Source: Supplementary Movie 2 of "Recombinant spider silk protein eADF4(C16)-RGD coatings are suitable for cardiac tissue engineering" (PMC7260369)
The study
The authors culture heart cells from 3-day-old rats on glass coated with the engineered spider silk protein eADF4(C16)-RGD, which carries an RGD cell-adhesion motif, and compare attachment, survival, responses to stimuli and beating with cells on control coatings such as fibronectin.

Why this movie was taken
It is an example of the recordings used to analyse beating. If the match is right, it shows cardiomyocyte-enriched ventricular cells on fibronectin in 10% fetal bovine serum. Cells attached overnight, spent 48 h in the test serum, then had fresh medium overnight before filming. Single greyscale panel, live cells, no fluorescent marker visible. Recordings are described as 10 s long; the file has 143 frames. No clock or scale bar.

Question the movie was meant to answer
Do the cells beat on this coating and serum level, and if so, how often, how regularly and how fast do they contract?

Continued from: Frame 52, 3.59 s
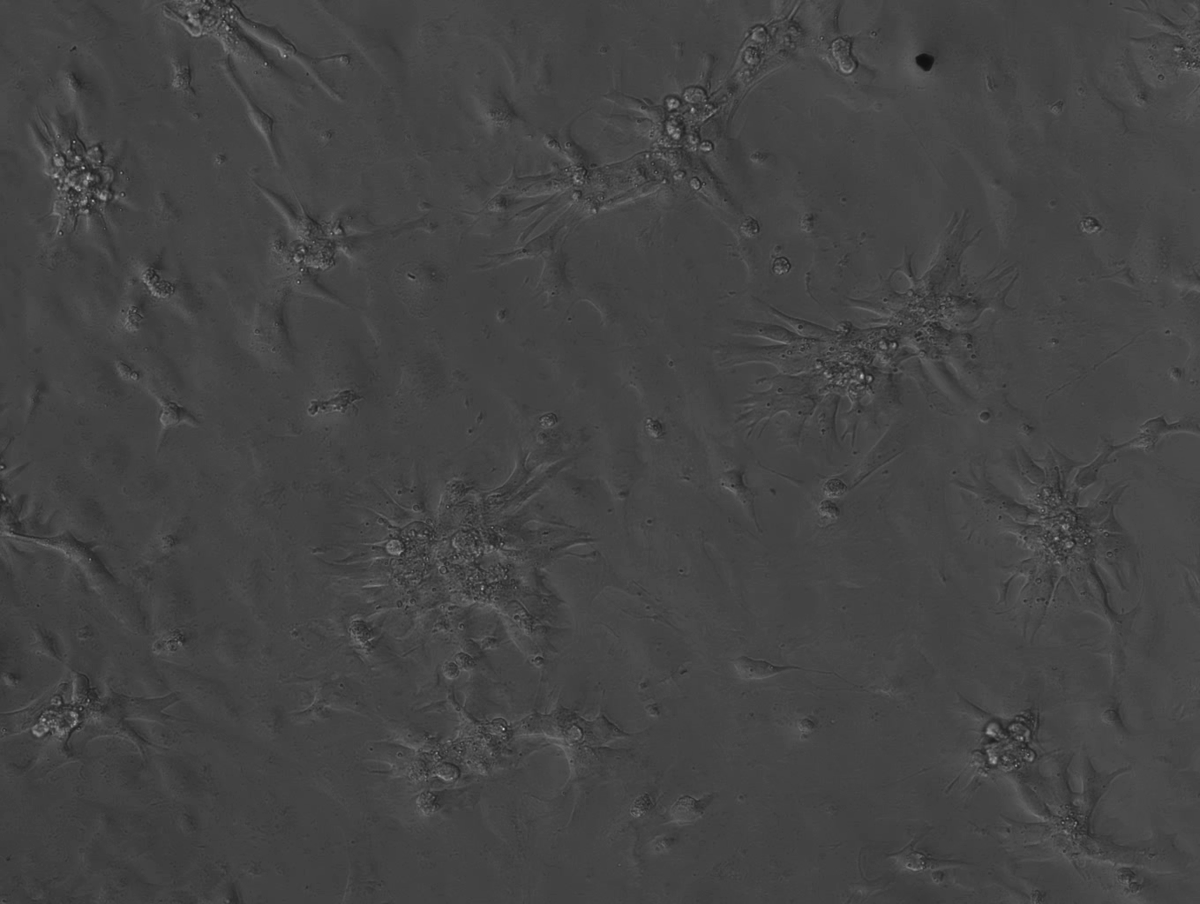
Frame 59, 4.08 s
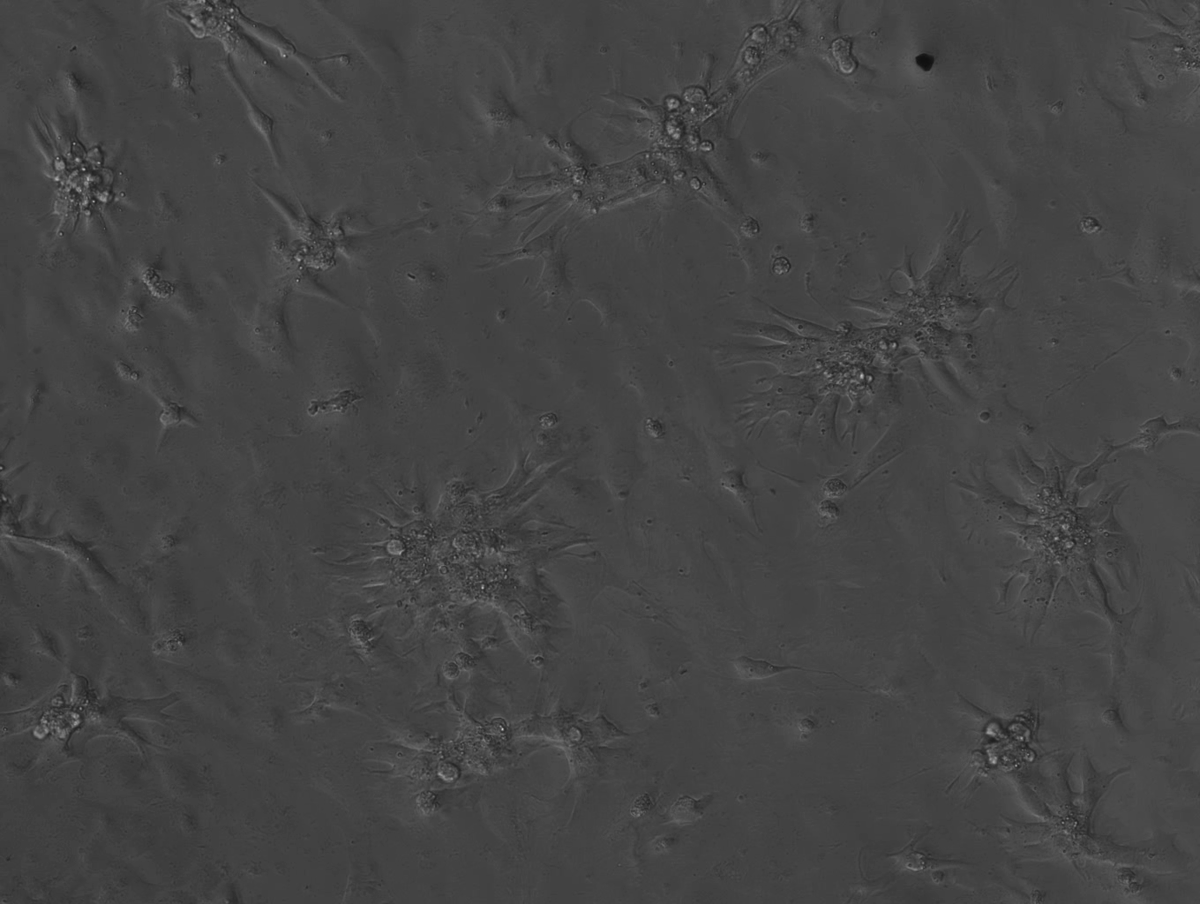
The second beat starts, again on the side of the rosette. The rosette island begins to pull in at 4.01 s and is fully engaged by 4.08 s, when the central pair has made about half of its movement. Both central islands were still at 4.01 s. The rounded cell on the smaller one turns from flattened to distinctly rounder and the granular core of the large island gathers inward, while nearby loose cells and the process tips stay put. Joint, abrupt onset fits calcium-triggered sarcomere shortening that tilts the passive surface cell.

The rosette leads by about one frame, as in the first beat, so excitation probably starts near it or just beyond the field on that side. Counting from 1.53 s, the central pair's interval is about 2.55 s, or 23 to 24 beats per minute. In between, the cells were quiet for roughly 2 s, a long diastole.

The branched, double-cored and radial islands have not yet moved. In the first beat they followed the central pair by 0.07 to 0.13 s, so if the excitation is conducted they should contract within the next two frames.

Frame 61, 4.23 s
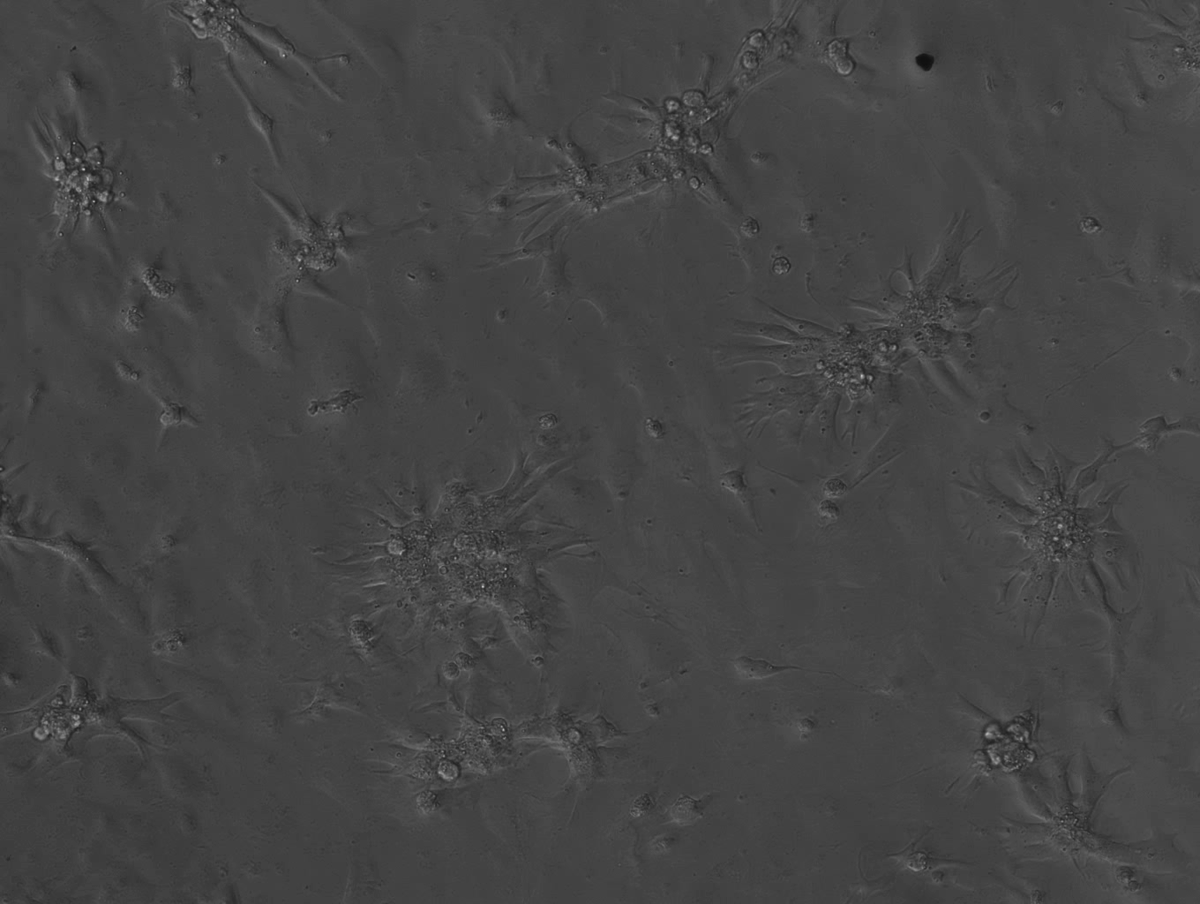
The branched, double-cored and radial islands fire their second beat, in the same order as before. The radial island and the mounded island beyond it are half to two-thirds contracted at 4.15 s. The branched and double-cored islands are still at rest then and mostly contracted by 4.23 s. Core and strand cells on the branched island make the same movements toward strand and core as in the first beat, and processes again converge on the other cores, while loose cells and debris stay put. The branched island's interval is about 2.56 s, or 23 to 24 beats per minute. The central pair is at its peak.

All the islands have now repeated the same sequence with nearly the same delays, about 0.1 s from the central pair to the branched island and 0.16 s across the whole field. Independent pacemakers would be expected to drift relative to one another, so conduction from one leading site is the better reading. In other work, myofibroblasts without excitable sodium current can relay activation between heart-cell groups over about 300 micrometres, with a marked delay [PMC5081362]. Flat bridging cells could do that here, though nothing in the frames identifies them.

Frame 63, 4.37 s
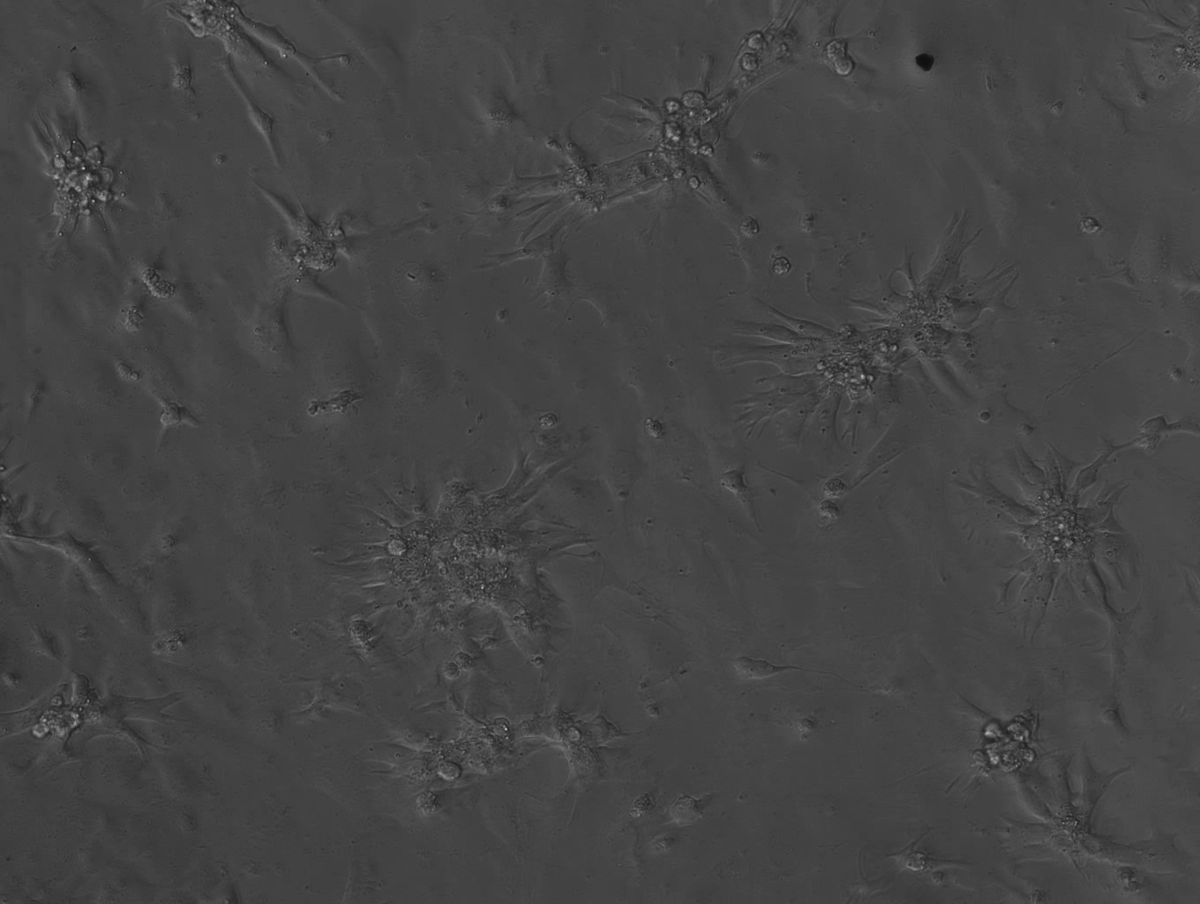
The central pair begins to relax between 4.30 and 4.37 s, while the branched island holds full contraction. The rounded cell on the smaller central island is prominent through 4.30 s and flatter in the next frame. By 4.37 s the large island keeps about three-quarters of its movement and the smaller one somewhat more. The process tips and nearby loose cells keep their places. As calcium is removed and crossbridges detach, the tissue under that cell drops back and releases its tilt.

The flattening comes about 0.3 s after the 4.08 s onset and about 2.5 s after the flattening at 1.83 s, so contraction lasts as long in this beat as in the first. The rosette is already about two-thirds relaxed, and the mounded island beyond the radial one has started back, followed by the radial island itself. The branched and double-cored islands show no clear recoil, in keeping with their later start and longer hold. With two beats, the pace of 23 to 24 per minute and its regularity remain provisional.

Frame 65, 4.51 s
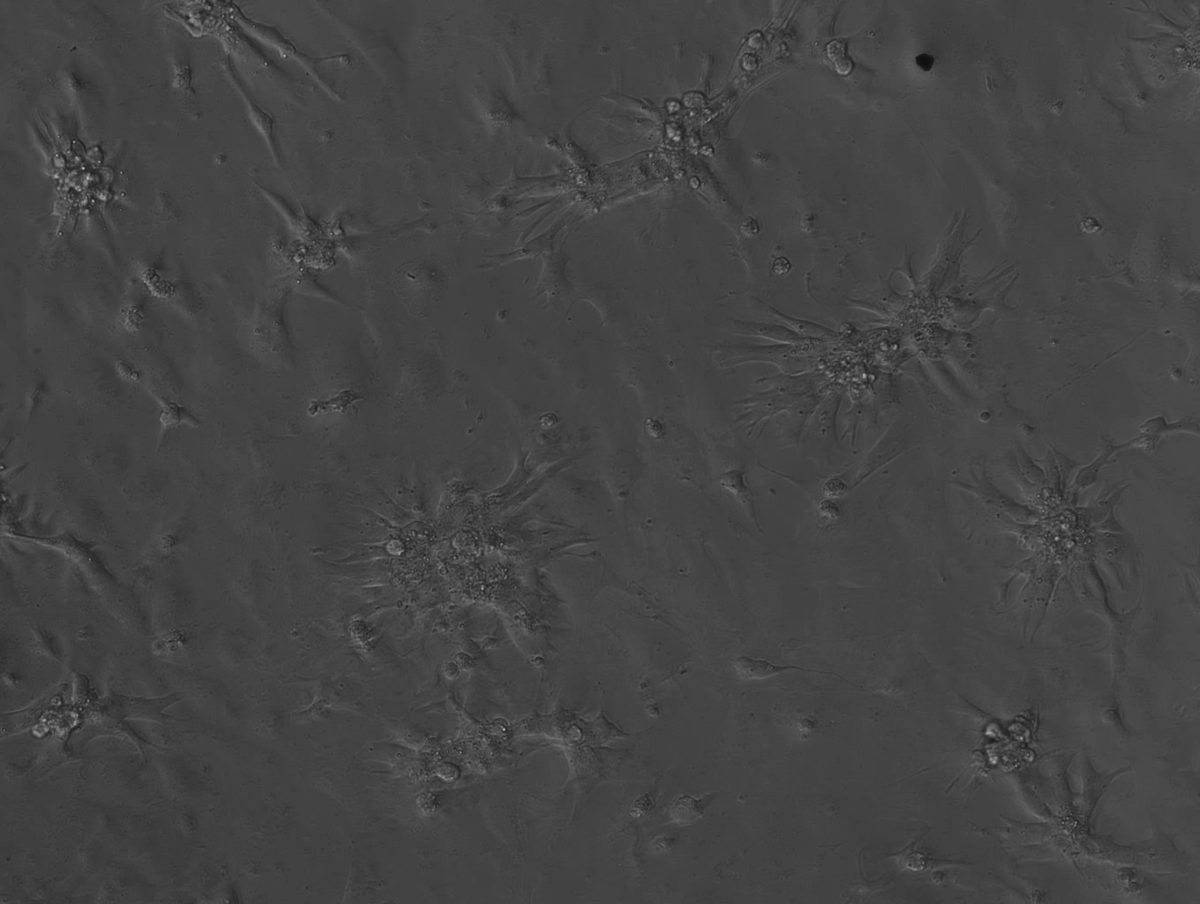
The central pair nearly completes its relaxation. About a third of the movement remains at 4.44 s and about 17% at 4.51 s, as granules and rounded cells in the large core spread outward again and the surface cell of the smaller island settles into its flattened resting shape. The process tips and nearby loose cells stay put. As crossbridges detach, stretched processes and elastic cytoskeleton draw the shortened cores back out against intact adhesions. The return takes longer than the onset, which filled only one or two frames.

The radial island and the mounded island beyond it relax over the same interval and have about a third or less of their movement left. One core of the double-cored island is relaxing while the core with more rounded cells shifts further and peaks at 4.51 s, as it did in the first beat, so this internal tug between its halves is repeatable. The branched island still holds nearly full contraction. If it repeats its first beat, its cells should start back near 4.6 s. The estimate of 23 to 24 beats per minute stands, still resting on two beats.

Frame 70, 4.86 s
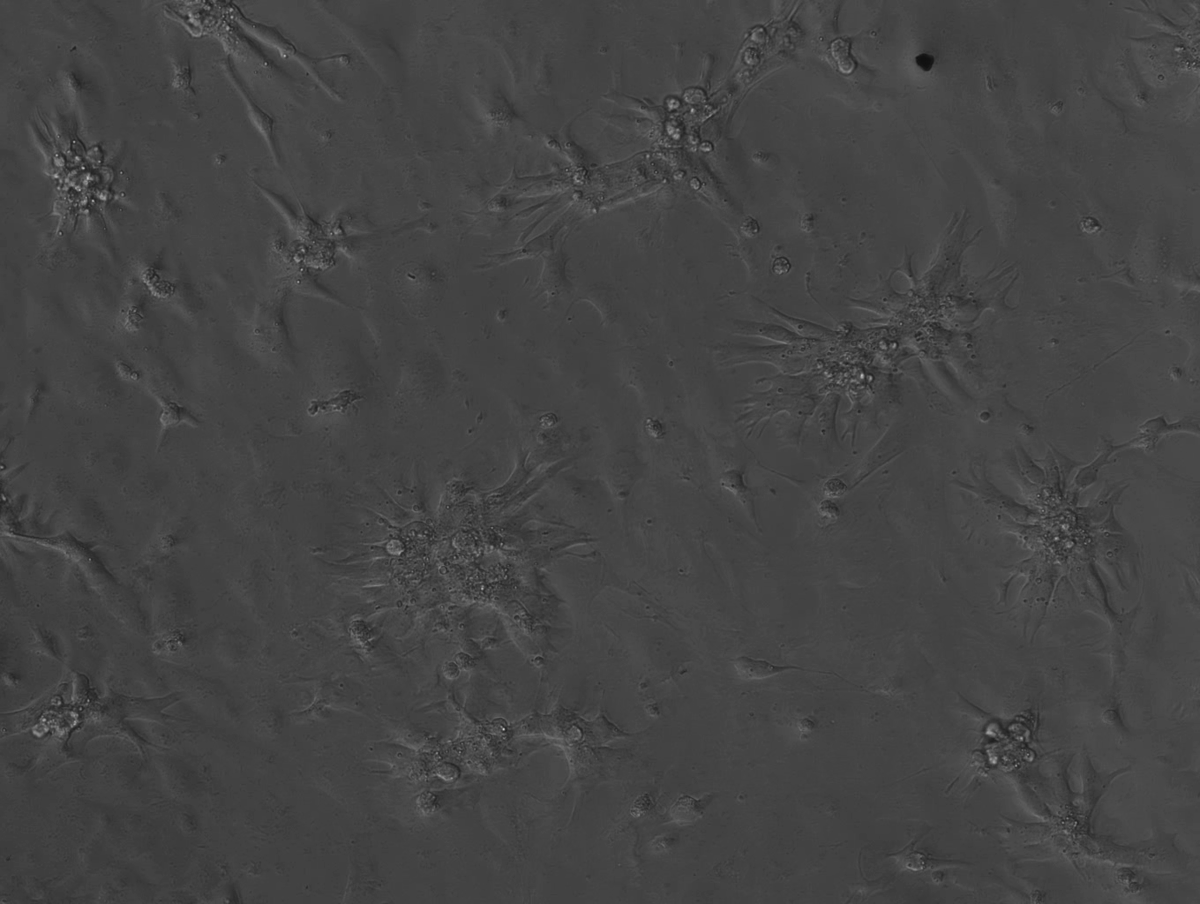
The branched island relaxes from its second twitch. Between about 4.58 and 4.72 s the rounded cells on its core and along the upper strand move back away from the strand and core, and the paired cell slides back out. Half the return is over by 4.69 s and more than 80% by 4.86 s, while nearby loose cells and the debris stay put. As crossbridges detach, recoil of the anchored processes and cytoskeleton carries these passive surface cells back.

The half-return comes about 0.5 s after half-contraction and about 2.56 s after the first one, so the second contraction-relaxation cycle copies the first in timing. Its peak movement is also the same within a few per cent. This supports a pace of 23 to 24 beats per minute, although one interval cannot establish regularity.

Both cores of the double-cored island recoil over the same period and reach rest by about 4.8 s, and the radial island has finished relaxing by then. The central pair shows no new twitch and stays at rest, as expected from its earlier onset.

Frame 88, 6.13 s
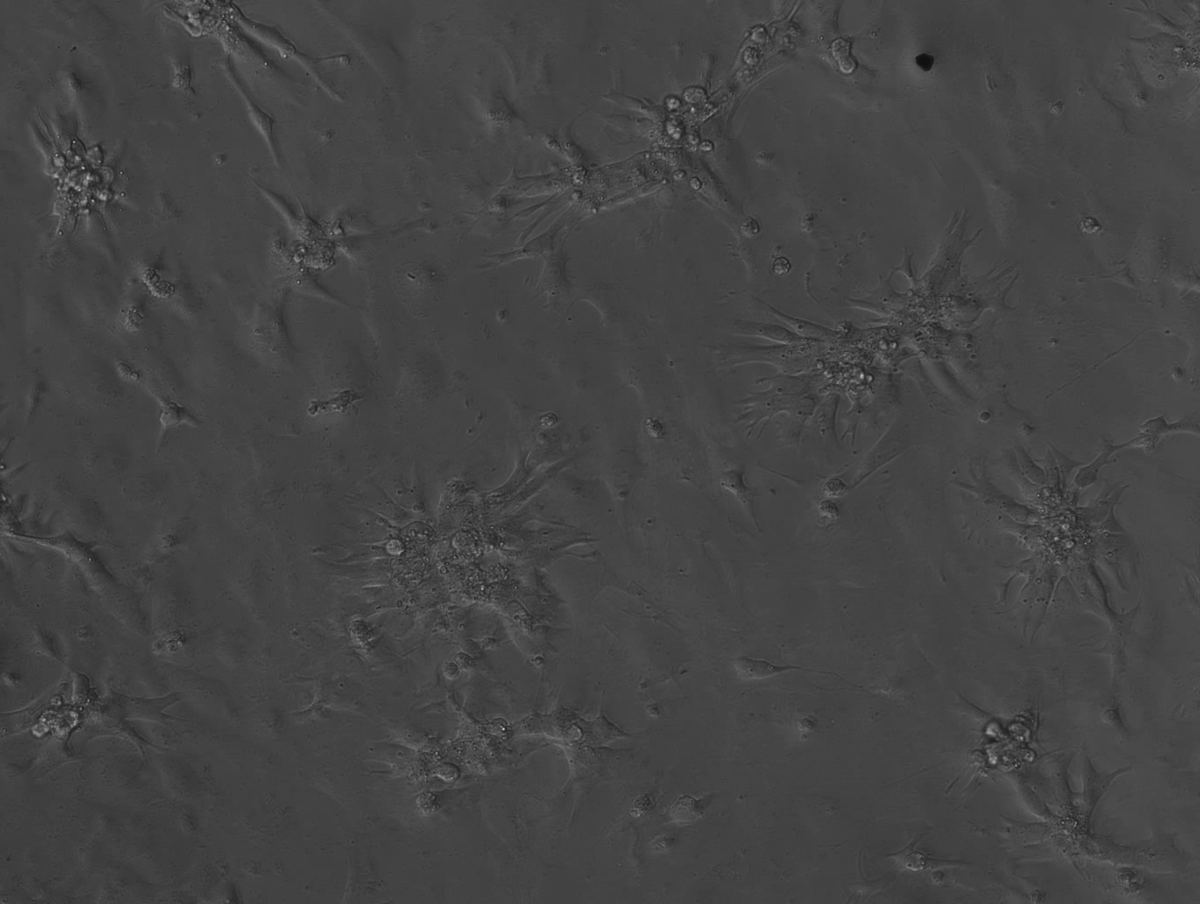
The islands are probably in the quiet interval between beats. From 4.86 to 6.13 s the double-cored and radial islands keep their granular cores and processes in place. Rounded cells on the branched island and central pair also show no new pull and return, only slight contrast changes that do not build in one direction. A twitch like the earlier ones, lasting about 0.3 to 0.5 s, should have been noticeable, though a very weak or nearly isometric one could be missed.

This second pause resembles the one before 4.08 s and fits pacing near 24 beats per minute, with no extra beats. Probably calcium is low, sarcomeres are relaxed and pacemaking cells are drifting slowly toward threshold, though neither voltage nor calcium is visible.

If the rhythm is regular, the central pair should fire near 6.6 s and the other three islands near 6.75 s. Those times would test both regularity and the repeated delay.

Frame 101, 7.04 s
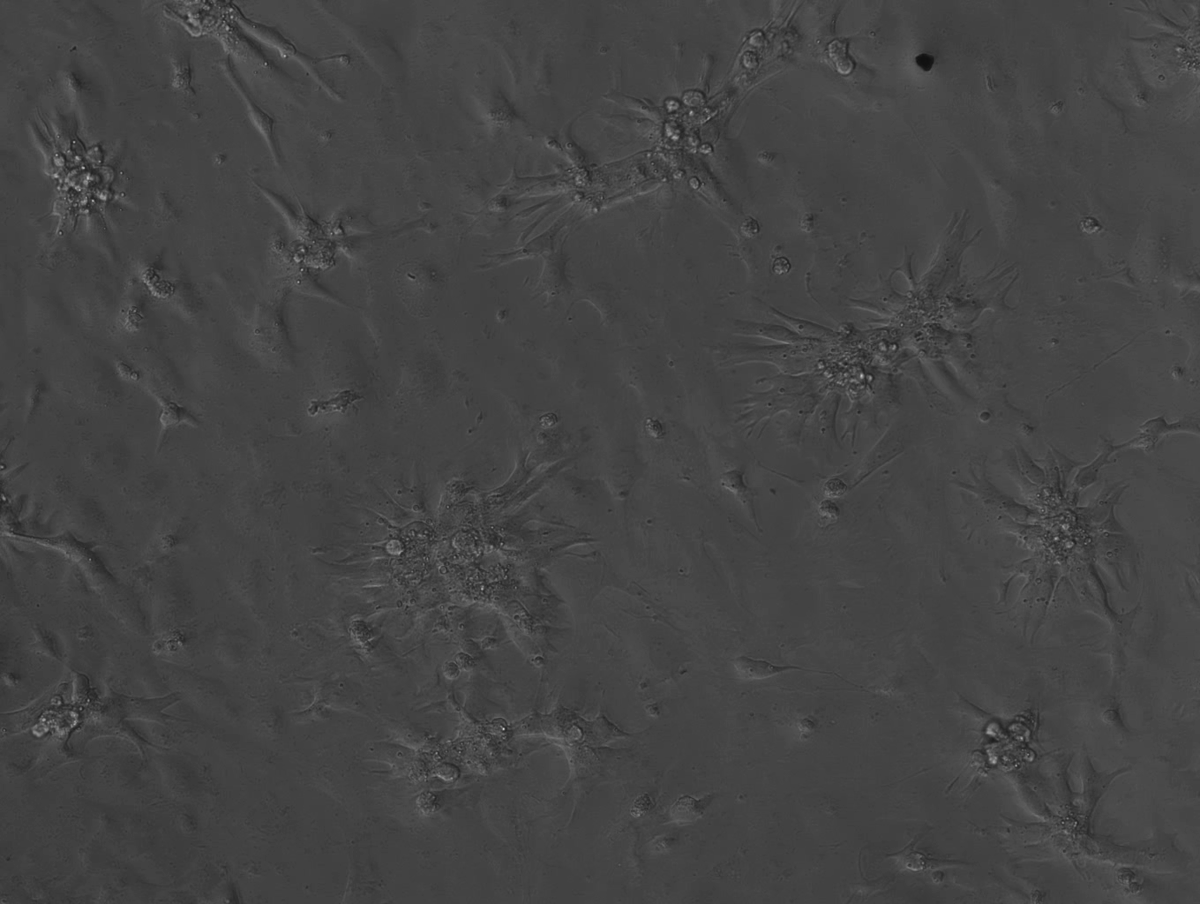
The third beat begins late and in a different place. The branched and double-cored islands, which were the last to contract in both earlier beats, now fire first. Their cores and processes are at rest at 6.97 s. By 7.04 s core and strand cells on the branched island have shifted toward the strand and core as before, and the processes of the double-cored island converge on its cores, while nearby loose cells and debris stay put. The radial island and the central pair are still at rest.

Counting from 4.20 s, the branched island's interval is about 2.8 s, against 2.56 s before, or about 21 beats per minute. The central pair did not fire at the expected 6.6 s, and neither did the rosette. The former leading site was therefore late, and cells near the branched and double-cored islands probably reached threshold first. This is how a second pacemaker takes over when the leading one slows. In other neonatal rat cultures, the site that starts the beat can also change within a half-minute recording [PMC4452796]. Small differences in diastolic depolarisation or calcium release could decide which site wins, but neither is visible here. If excitation is conducted from here, the radial island and then the central pair should follow.

